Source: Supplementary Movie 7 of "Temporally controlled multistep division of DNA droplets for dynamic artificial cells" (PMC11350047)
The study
The authors build cell-free liquid droplets from Y-shaped DNA nanostructures held together by DNA linkers, and test how added nucleic acids and an enzyme affect the droplets over time. No living cells are present.

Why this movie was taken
The droplets contain three Y-shaped nanostructures, A, B and C, with one linker joining A to B and another joining A to C. The added mixture contains free DNA strands designed to cut the A-B linker, strands designed to cut the A-C linker but pre-bound by inhibitor RNAs (miR-1246 and miR-1307-3p, 1.25 RNA per strand), and RNase H, which degrades RNA in RNA-DNA hybrids. Green is A (6-FAM) and blue is B (Alexa 405); red is taken to be C (Cy3), inferred from the dyes and plot colours. Single merged panel, spinning-disk confocal, 63 °C. The printed clock (h:min:s) runs from 00:03:57 to 00:51:14, about 1 min per frame; its zero is presumably the addition. Scale bar 20 µm.

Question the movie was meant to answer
Does the arrangement of the three components change after the addition, and if so, how and when for each colour?

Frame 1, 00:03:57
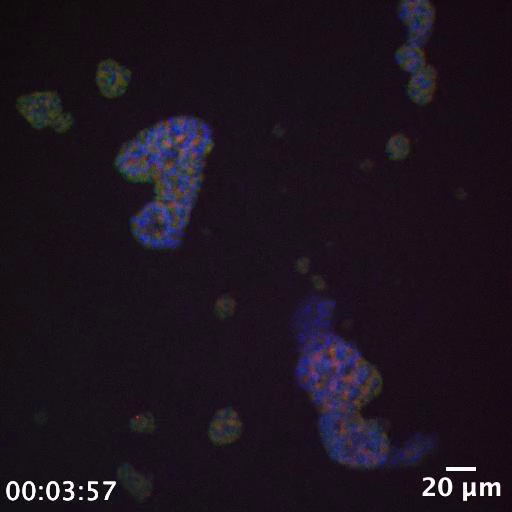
These cell-free droplets are networks of three Y-shaped DNA nanostructures. In related DNA liquids, each Y binds its own kind through sticky ends, and at warm temperatures those pairings break and re-form quickly enough for the network to flow. Linkers joining A to B and A to C should keep all three in one phase, with A as the shared partner. Free strands can attack the A-B linker at once, whereas the A-C cutters are held by miRNAs until RNase H, presumably a heat-tolerant form at 63 °C, digests the RNA. The excess RNA should lengthen that delay. The experiment therefore asks whether a built-in timer makes B separate first and C later.

By 3:57 the droplets are already unmixed on a scale of a few micrometres: B-rich patches are interleaved with patches where A and C signals largely overlap. This fits early loss of A-B links while A-C links mostly hold, although a few C-leaning spots leave that pairing uncertain. Some end lobes look nearly all B, but they are blurred and dim, so this is probably defocus. Without a frame from before the addition, I cannot exclude pre-existing patchiness; in a companion movie with a different RNA condition, however, A and B share one phase for over 20 minutes, so a B split is not the default state of such droplets. The lobed, chain-like bodies are probably droplets caught while fusing, their rounding slowed by viscosity.

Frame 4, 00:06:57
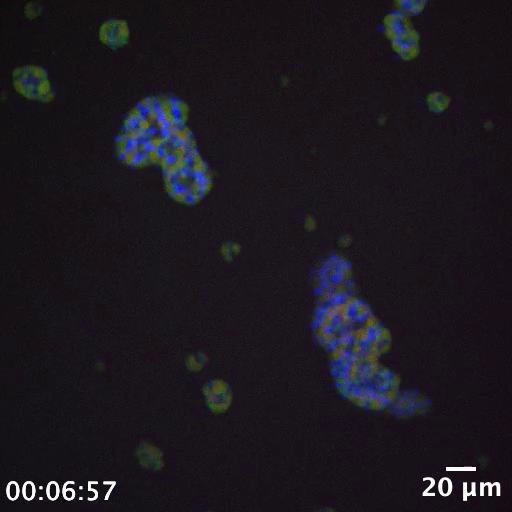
The droplets are now demixing more completely, and the fluid inside them is coarsening. Over these three minutes the fine mottling becomes fewer, larger and sharper B domains set in a matrix where A and C still largely overlap, and even the small droplets now resolve B patches. Continued cutting of A-B linkers probably raises the cost of B touching A, while like domains merge to reduce that interface. This ongoing change makes fixed, pre-existing patchiness a less likely explanation.

The C-leaning spots have mostly blended into A-rich areas, which fits A-C linkers still holding with their cutters restrained. The tint also shifts toward A across the field, so I would not read that shift as loss of C.

Surface tension is slowly shortening and rounding the hooked body, confirming that it flows.

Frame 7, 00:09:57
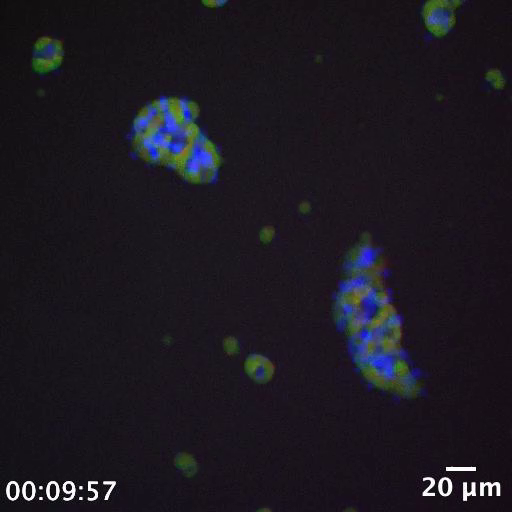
Demixing has moved from many small patches toward a few large ones, and B is now also being pushed to the droplet surface. In the large bodies, B domains have merged into broader patches separated by thick A/C bands, and small B beads now stud the outer edge. They bulge on opposite sides, so a simple offset between channels is unlikely. With A-B linkers being cut, B probably gains little from contact with A and can bead up against the surrounding solution. I cannot tell whether any beads have detached.

Small droplets simplify sooner, probably because they hold fewer domains to merge. One now has a single B pocket inside an A/C body, while some of the smallest no longer show B in this plane, through either expulsion or rotation.

A and C still largely overlap, with only faint C-leaning areas, so the A-C linkers appear mostly intact. The other large body's neck has shortened and thickened, so the network still flows as a whole while it demixes.

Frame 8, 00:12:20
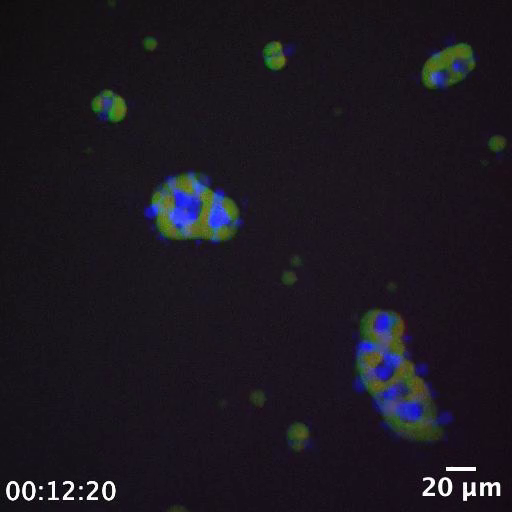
B is consolidating both inside and outside the A/C network, by flow and merging of like with like. In the compact large body, many small B patches have become two main pools divided by a smooth A/C band, while the surface beads are now fewer and larger. B beads probably grow by fusing along the surface or by taking up B from internal domains that reach it. Most stay attached, suggesting that B still adheres to A/C, perhaps through uncut linkers. A few faint B spots seem separate, but contact could lie outside this plane.

The small droplet with a central B pocket now shows B mainly at its margin, which favours expulsion, although rotation remains possible.

A and C still largely overlap, with only faint C-leaning patches inside the bands, so there is no clear sign yet that the A-C cutters have been released. The compact body's waist has filled in further, so its A/C matrix remains fluid.

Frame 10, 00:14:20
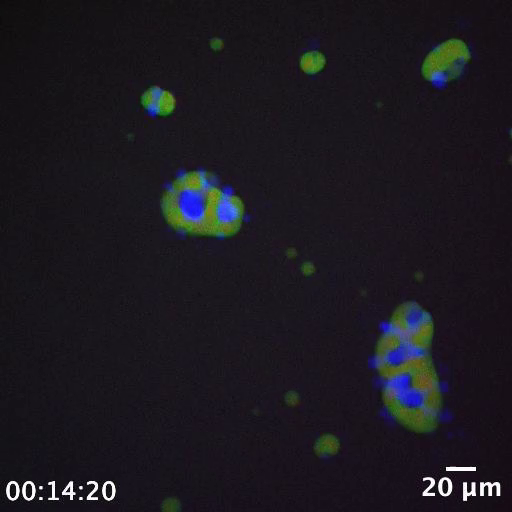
B is now leaving the smaller droplets, while in the large bodies it stays trapped and rounds up. In the oval droplet, one of two internal B pockets has reached the edge and bulges into the solution, and the other has faded at the margin. A small droplet that B had divided into two A/C lobes has become a nearly uniform A/C sphere, with only faint B just outside. The lobes probably fused as B was squeezed out. Seeing this in several droplets strengthens expulsion over rotation, though B could still touch them outside this plane.

In the compact body, the ragged main B pool has become a smooth oval, as expected when interfacial tension acts on a liquid inside a liquid. Its thicker A/C shell probably delays escape. The long body keeps shortening, and two of its B pools now touch.

A and C remain together and look more evenly mixed, so A-C cutting is still not evident.

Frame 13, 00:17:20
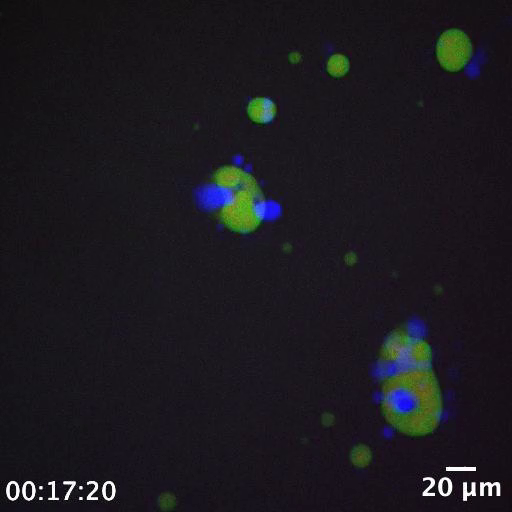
The large bodies are now expelling their B pools too, so the thicker A/C shell delayed escape only briefly. In the compact body, the smaller pool breaks out first and beads up outside. The shell over the main pool then thins until that pool bulges from the opposite side, leaving A/C pinched between them. Loss of A-B links probably makes buried B interface costly, so a pool that reaches the edge is driven outward. The body also turns, which may exaggerate this, but rotation alone would not explain both pools emerging.

The oval droplet has cleared its B and rounded up, with B beads beside it. The two-lobed droplet has fused into a near-sphere, its B band shifted to one side and overlapping A/C, perhaps above or below it. In the long body, the touching pools have merged and the end pool now protrudes.

B mostly stays beside A/C, suggesting residual adhesion. A and C remain together, so the delayed A-C cut is still not evident.

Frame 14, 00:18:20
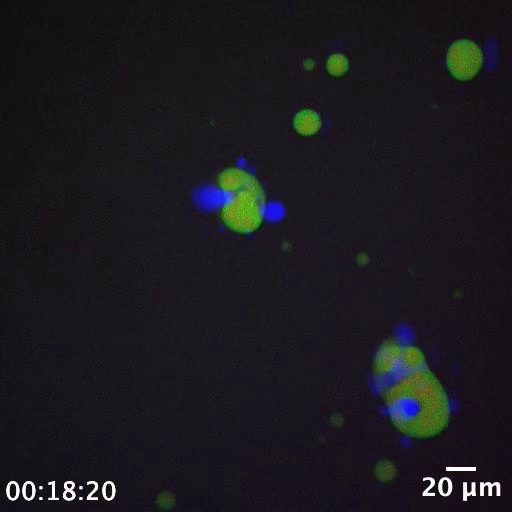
B is completing its exit from the smaller droplets, and the step can be quick. The near-sphere that carried a B band a minute ago has drifted about 30 µm (assuming it is the same droplet, as its size suggests) and is now an A/C sphere with only a faint B haze outside. Either the B cap slid off or the drifting droplet turned and put it out of focus, so detachment is not proven.

In the compact body, the smaller B bead has rounded up and overlaps A/C less, touching it over a narrower contact. Continued loss of A-B links would weaken adhesion this way, letting B's own surface tension shape the bead. The larger pool still reaches into the cleft between A/C lobes. The long body's buried pool looks smaller in this plane, with B overlapping A/C toward the near edge, probably on its way out.

A and C still share every body. Droplet centres look slightly C-leaning, but too weakly to signal A-C cutting.

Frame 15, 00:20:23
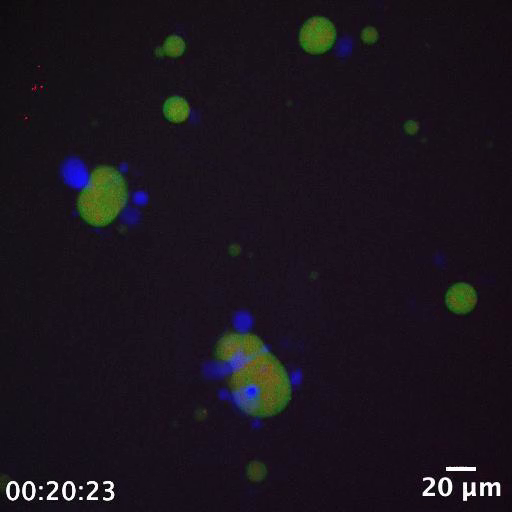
B has now almost cleared the compact body, and the A/C fluid it split is healing behind it. The B pool that filled the cleft has become an external bead on a narrow contact, while the A/C lobes have fused into one rounded mass with a shallow notch there. Interfacial tension probably drives both changes. In the long body, the two end lobes have also joined, the B band between them has shrunk and bulges out at one side, and the buried pool is smaller.

The whole field has shifted by about 100 µm, probably through flow or stage movement, yet B beads stay beside their A/C partners even as neighbouring droplets change spacing. That favours weak adhesion, and a B bead beside the near-sphere makes the detachment considered at 18:20 less likely.

A and C still share every body. C-leaning patches inside the long body are slightly clearer, perhaps an early weakening of A-C links, but they lack distinct boundaries. The pinpoint C specks away from droplets are not evidence of C release.

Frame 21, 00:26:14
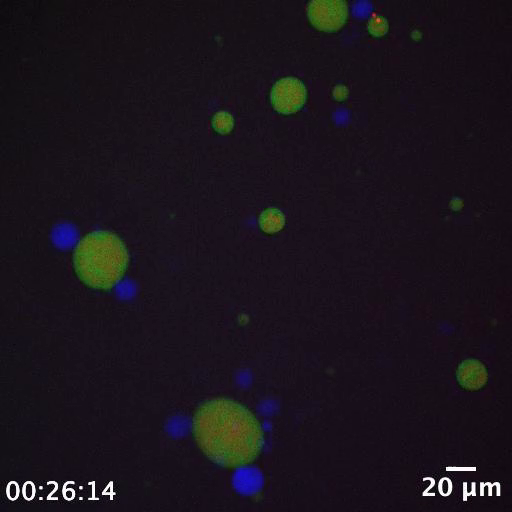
The A-B split is now essentially complete: B and A/C behave as two separate liquids. In the long body, the B band drains out first, leaving a notch that closes by about 24:23, while the buried pool fades toward the far edge and a large B bead stands outside there. The remaining A/C body is a smooth oval and the compact body is nearly a sphere, as surface tension would drive once internal B no longer holds the lobes apart. Like still joins like: B beads beside the compact body merge, and a small A/C droplet fuses into its A/C neighbour, yet B does not re-enter A/C.

Some B beads beside the long body now show a gap in this plane, suggesting adhesion is being lost, although they linger nearby and could touch out of plane.

A and C still share droplets. Their mottling and the A-leaning rims are suggestive, but C has formed no bounded domains, so A-C cutting remains unproven.

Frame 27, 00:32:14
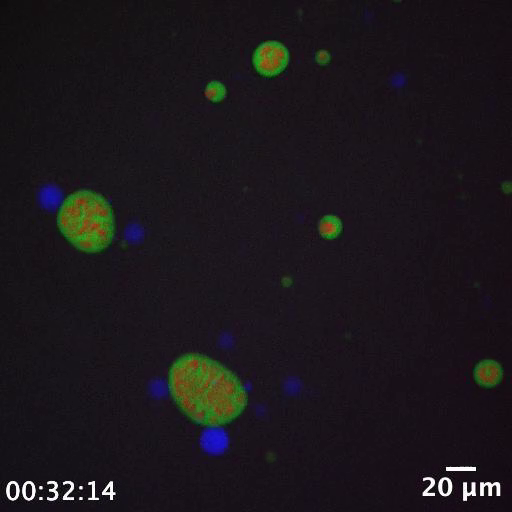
The delayed second split is now under way: C is separating from A inside droplets that have already lost B. Small droplets lead, with distinct C-rich patches by about 28:14, while the large bodies show only weak mottling until about 30:14. By 32:14 C-rich patches have sharp boundaries in every sizeable droplet. Such delayed onset fits RNase H having digested the miRNAs and freed the A-C cutters, although neither step is visible and slow leakage could also contribute. The lead of two or three minutes in small droplets fits cutters arriving from the solution, since a smaller body fills sooner, although coarser patches are also easier to see there.

C patches merge fastest in small droplets, two of which now hold essentially one C domain, while large bodies remain finely divided. A forms a continuous rim, so it probably has the lower tension against solution; the A-leaning rims at 26:14 now look like an early sign.

The large bodies have stretched, reversing their rounding, and their outlines have grown by 10–15% since 26:14 while small droplets have not grown. Perhaps cutting loosens the network so that it takes up solution and loses surface tension, or internal domains deform it. B stays outside, and one bead has left the compact body's edge in this plane, consistent with further weakening adhesion.

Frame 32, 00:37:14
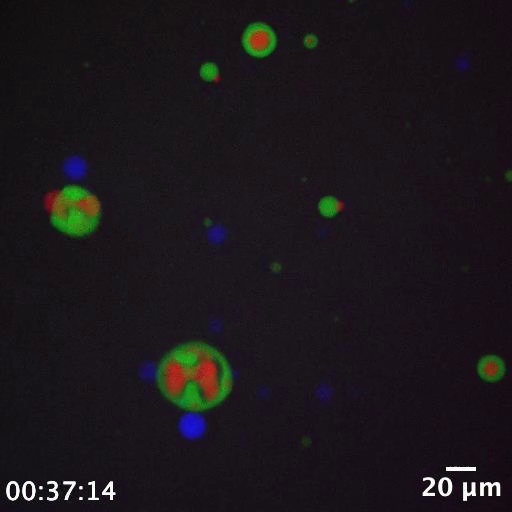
C is now repeating B's route out of the A fluid: its domains merge into pools, and the first ones are being expelled. Two small droplets each carry a C bead outside a nearly pure A sphere, one emerging from about 33:14 and the other by 36:14. The compact body pushes C out at one side from 36:14, near its B bead, yet the two stay distinct, as expected if no linker joins them. Larger or centred cores remain enclosed by A, so exit probably waits until a pool touches the edge.

In the long body, fine patches become two large C pools within three or four minutes, and a dark crescent opens between one pool and its A shell. This is probably a solution-filled gap, suggesting that A-C adhesion is failing as freed cutters remove the linkers.

The long body has also rounded up, so the stretching I noted at 32:14 was transient, probably caused by its finely divided interior.

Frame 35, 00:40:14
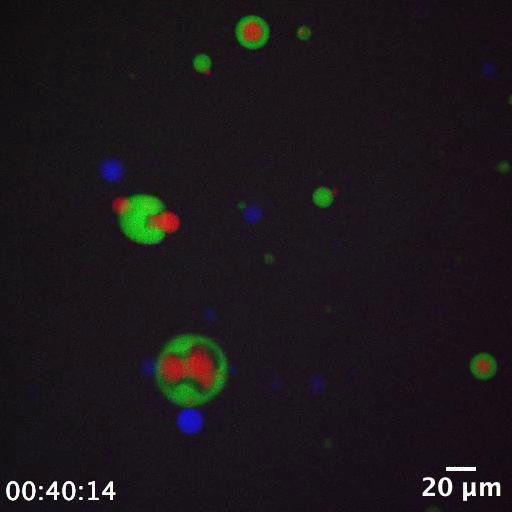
C is now leaving the compact body at a second site, following B's earlier route. The body turns as it drifts, and its internal C pool looks enclosed at 38:14, bulges out by 39:14, and by 40:14 is a rounded bead with a tail still in a cleft of A. Rotation may exaggerate the speed, but the remaining A is now nearly free of C, so C has really been expelled. Freed cutters have probably removed most A-C links here, letting interfacial tension squeeze C out. The first C bead passes close to B without merging, and B then stands clear, so these two liquids do not appear to mix or hold together.

In the long body, the two C pools are joining through a broadening bridge, and the dark gap extends further around them, supporting failing A-C adhesion although the A shell is unbroken. Centred C cores in the smaller droplets barely change, consistent with exit requiring contact with the edge. Beside one small A sphere, the C bead now barely touches and looks fainter, either detaching or leaving focus.

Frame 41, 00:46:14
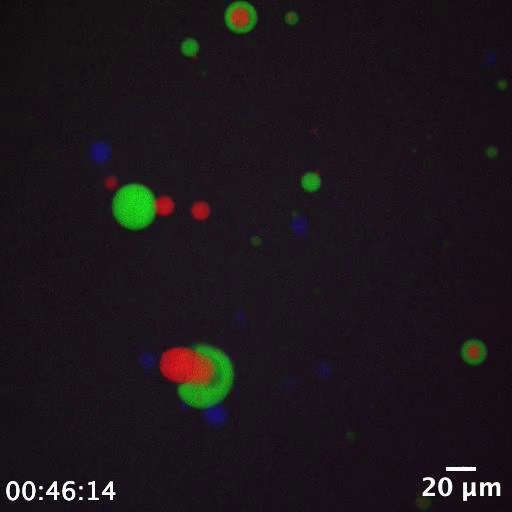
The last large A shell appears to have burst and is releasing its C core. In the long body, the C pools merge into one by about 43:14 inside an A shell that had swollen slightly, to about 52 µm across at 42:14, while neighbouring droplets shrank. Between 42:14 and 43:14 the body lurches about 15 µm relative to nearby B beads, away from the side where its shell now looks thinnest. By 44:14 the dark gap has vanished and the body is about 45 µm across, some 14% narrower; over the next two minutes C slides out on the thin-walled side as a large bead, leaving a thick A cup. This suggests that the shell ruptured, trapped solution escaped, and A retracted by surface tension. In other DNA droplets, cut fragments trapped in solution-filled vacuoles swell the droplet, and popping drives it the opposite way (PMC10275875). The hole itself is not visible, and the neighbouring B bead dims at 43:14, so turning or a focus shift may add to the apparent shrinkage.

In the compact body, the C tail withdraws and A heals into a clean sphere. One C bead still touches it, while another shows a gap, fitting failing A-C adhesion. A further C bead, first clear at 43:14, probably came from another plane.

Centred C cores in smaller droplets persist, so separation remains incomplete there. B still mixes with neither.

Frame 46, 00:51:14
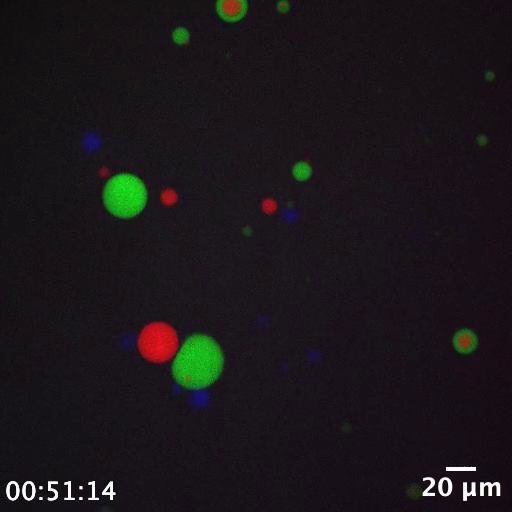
A and C finish separating in the largest body, completing the sequence of B leaving first and C later. C slides out of the A cup and rounds into a sphere by about 48:14. The cup then fills in over the next three minutes, from crescent to near-oval with one side still flattened toward C. Surface tension probably drives both, with A slower because it must flow farther. A tiny C spot remains in A.

Beside the compact body, the C bead's contact with A narrows until a gap opens by 50:14, as expected if freed cutters have removed most A-C linkers. Another C bead drifts about 50 µm farther from A in five minutes, too far for diffusion at its size, so local flow probably carries it. It nears a B bead without merging.

Centred C cores persist in a few smaller droplets, so the linkers may be cut there too, with escape still blocked by an intact A shell.

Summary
These cell-free droplets are liquid networks of three DNA Ys, with A linked to both B and C. Cutting a linker should remove the reason for its two partners to share a phase, after which like merges with like and interfacial tension shapes the products. By 3:57 B is already patchy within A/C. Its domains coarsen and bead at the surface by about 12:20, then leave most small droplets and the compact body by about 20:23. The long body clears by about 26:14, while A and C remain together. C then demixes from A, with distinct patches in small droplets by about 28 min and in the large bodies between about 30 and 32 min, and forms pools by 37:14. C exits some small droplets from about 33 min, the compact body from 36 min and the long body from 44–46 min. By 51:14 the large bodies have become separate A and C liquids, with B outside, although some small droplets keep C cores.

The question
Yes, the arrangement changes in two steps. B separates first, already under way at 3:57 and essentially complete by 26:14 (see 12:20 and 20:23). C follows, with clear domains from about 28 min in small droplets and by 32:14 everywhere, and expulsion from about 33 min (37:14 and 51:14). A, the shared partner, stays with C through the first step and ends as nearly pure droplets or as shells around C.

The movie answers the order and timing clearly, but the mechanism only partly. The delay fits RNase H releasing miRNA-blocked cutters, yet RNA digestion and linker cutting are not visible, and this movie includes no control without enzyme or miRNA. The companion Pathway 1 movie (Supplementary Movie 6), listed as a different RNA condition, reverses the order: C beads off within minutes while A and B stay mixed until about 30 min. The order is therefore not fixed by the three liquids themselves, which supports a timer set by the RNA. There is also no pre-addition frame, and the C colour assignment is inferred.

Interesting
C demixes after a long mixed period, and small droplets lead the large ones by two or three minutes. In Supplementary Movie 6 the smaller droplets also look patchy first at the second split. A and C may stay miscible until linker density falls below a threshold, reached sooner where cutters entering from solution have less volume to fill. I am moderately sure; measure linker cutting with a FRET-labelled linker while varying miRNA excess and droplet size.

Dark gaps open around C in the long body from about 36–37 min. The body swells slightly to about 52 µm while its neighbours shrink, then lurches about 15 µm at 43 min and falls to about 45 µm by 44:14. If it is near-spherical and cut near mid-plane, that is about a third of its volume in two minutes, while two smaller neighbours hardly change. Vacuoles in other DNA droplets swell with trapped cut fragments, then pop and propel the droplet (PMC10275875), so a similar burst is likely. I am fairly confident of the gap and the sudden shrinkage, less so of the cause; test with a fluorescent tracer in solution and fast z-stacks.

Droplets also shrink slowly: one small droplet loses about 28% of its outlined area between 29 and 51 min without expelling its core. Partial dissolving is possible, since some related Y-shaped DNA liquids first form droplets near 63 °C (PMC10044877), but slow focus drift could contribute; droplets without cutters or enzyme at the same temperature would tell.

Centred C cores persist inside A in some small droplets, while others expel C by 37:14. An intact shell may trap C even after linkers are cut, although remaining linkers are possible. I am unsure; labelled linkers, longer imaging or gentle shear would help distinguish these.

